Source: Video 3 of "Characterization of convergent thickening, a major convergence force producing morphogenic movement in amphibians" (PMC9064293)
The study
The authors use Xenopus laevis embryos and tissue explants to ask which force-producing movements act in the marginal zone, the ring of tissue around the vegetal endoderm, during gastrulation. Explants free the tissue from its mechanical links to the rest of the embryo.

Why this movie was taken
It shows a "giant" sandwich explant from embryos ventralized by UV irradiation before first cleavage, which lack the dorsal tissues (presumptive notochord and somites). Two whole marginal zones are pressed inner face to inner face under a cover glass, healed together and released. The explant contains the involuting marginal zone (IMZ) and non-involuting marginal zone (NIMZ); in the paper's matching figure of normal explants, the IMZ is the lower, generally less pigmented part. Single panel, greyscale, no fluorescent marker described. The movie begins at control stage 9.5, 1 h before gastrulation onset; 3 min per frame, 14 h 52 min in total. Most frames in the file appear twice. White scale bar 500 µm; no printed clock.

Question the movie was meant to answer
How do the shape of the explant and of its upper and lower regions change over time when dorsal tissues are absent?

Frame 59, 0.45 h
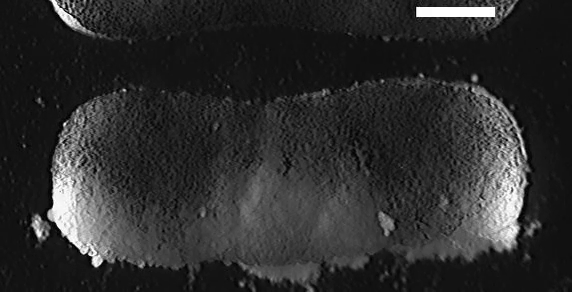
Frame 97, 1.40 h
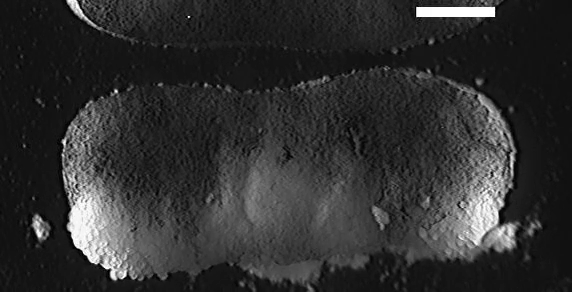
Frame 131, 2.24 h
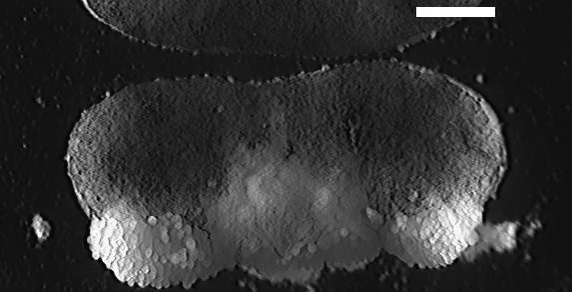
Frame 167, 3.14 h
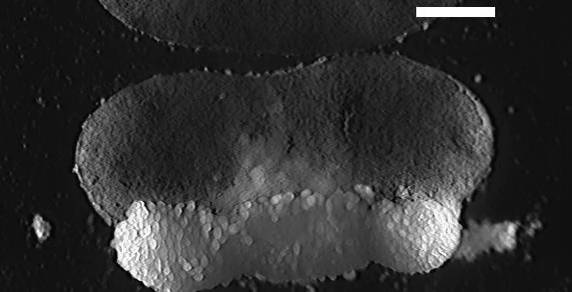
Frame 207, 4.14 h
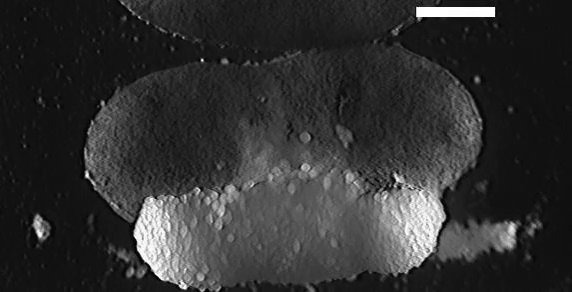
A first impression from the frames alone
Creasing and pale-cell advance start at the ends and reach the midline last. Seen: large cells round up and a dark crease opens near one end by 1.97 h. The other end follows by about 2.24 h, and the continuous arched front crosses the centre only by 2.8-3.1 h. Established: UV ventralization makes embryos more nearly radially symmetric, so bottle cells would be expected at similar times around the margin. Inference: the order could reflect residual dorsoventral polarity, a signal or mechanical trigger spreading from the cut and healed ends, or the smaller distance between crease and cut edge near the ends.

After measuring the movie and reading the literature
One end of frog explant uncovers early
In one belly-type frog explant the surface layer begins to peel back clearly early at one cut end, while the other end and the middle follow within about a quarter of an hour of each other, and the cause is untested.

When this explant gastrulates, its surface epithelium creases and withdraws, and pale cells below round up. The paper attributes this to retracting bottle-cell epithelium. The question is whether ends-first order means anything. It rests on one ventralized giant; there is no replicate, no marked meridian and no view of the other face, so no cause can be tested here.

The order is partly as described. The right end creases by 0.35-0.65 h, the left at 1.25-1.4 h, and the centre makes its own crease at 1.5-1.6 h. Left and centre are nearly together, given about ±0.15 h of reading error. The time first given to the centre is when separate creases join, and the last stretch to join lies left of the midline. The front crosses the centre at about 340 µm/h. A wave from the ends and a shorter path to the cut edge are not supported.

Is the ventralized margin really synchronous? The paper says bottle cells start at nearly the same time all around, at about stage 10.5. In its Video 1, 2 of 2 ventralized embryos are uneven, but only 1 of 2 starts from one side. The spread of sector onsets is 1.25-1.3 h and 0.55-0.9 h with fixed thresholds, but 0.75 and 0.5 h when each sector is scaled to itself. This is enough for the left end and centre. It does not cover the right end, which precedes every sector of those embryos.

Because a giant is one ring cut once, without reference to dorsal, its ends were neighbours and its middle opposite. An early sector at the cut could make ends early. That is inference, at about 42%. A cut-end or handling effect is almost as likely, about 40%. Of 5 other explants, 2 are clearly ends-first but have dorsal or lateral ends and so do not discriminate, 2 with ventral ends are suggestive, and the lithium giant does the opposite.

The paper prints the pattern at G+2 h in Fig 2B without comment, draws these giants as uniform, and plots only their total width. The nearest other paper opened shares the symmetry assumption. What remains is a small timing asymmetry in one explant, probably ordinary variation or handling, and a reminder that 'nearly the same time' covers roughly 0.5-1.3 h in two embryos, depending on how onset is scored.

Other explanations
1) Cut-end or handling effect (healing edge, release from cover glass): about 40%. FOR: the right end precedes any sector of the uncut embryos; both Video 2 giants look end-early though their ends are ventral; the authors made ventrally centred giants to control for healing artefacts at the lateral edges and mention subtle construction differences. AGAINST: 1 of 5 explants, lithium, does the reverse; the first right crease lies some 60-70 px inside the face, not at its margin; the left end is hardly ahead of the centre.
2) Shorter distance from crease to cut edge at the ends: about 4%. AGAINST: by-eye distance at onset about 130-180 µm right, 300 µm left, 30-160 µm centre, so not shorter at the left end.
3) A wave from the ends: about 5%. AGAINST: the centre creases on its own while x 200-240 is still closed.
4) Lighting only: about 9%. FOR: ends are brightest, marginal left-centre lag. AGAINST: right-end crease and large cells remain after local equalisation.

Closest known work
PMC9064293 (opened): nearest. Same movie and the pattern visible in Fig 2B; retraction described; it claims near-simultaneous bottle-cell onset in ventralized embryos. Left as new: only the onset order in this single explant, and a measured spread of 0.5-1.3 h, threshold dependent, in the paper's own two embryos.
PMC5896886 (opened by passages): ventralized giants cut without reference to dorsal because embryos are symmetrical; says they form no or very limited dorsal tissue. No onset order in the passages read; its ventralized giant movie was not available.
PMC5971218 and PMC5589415: openings only, different questions.
Five searches made; older bottle-cell papers not reached.

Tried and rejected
- Automatic crease maps by sector: unusable at the ends.
- Kymographs: right outline caught debris late and a mask step lies at about 0.1 h; used only for central front speed.
- Wave from the ends, and crease-to-edge distance: not supported.
- Video 1 onset maps: spread depends on the threshold, 1.25-1.3 h falling to 0.75 h in the right embryo and 0.55-0.9 falling to 0.5 h in the left; the latest right-embryo sectors have weak signal near glare. My first reading, that the embryo spread matches the explant lag, was withdrawn.
- 'Both ends well before the middle': narrowed to the right end.

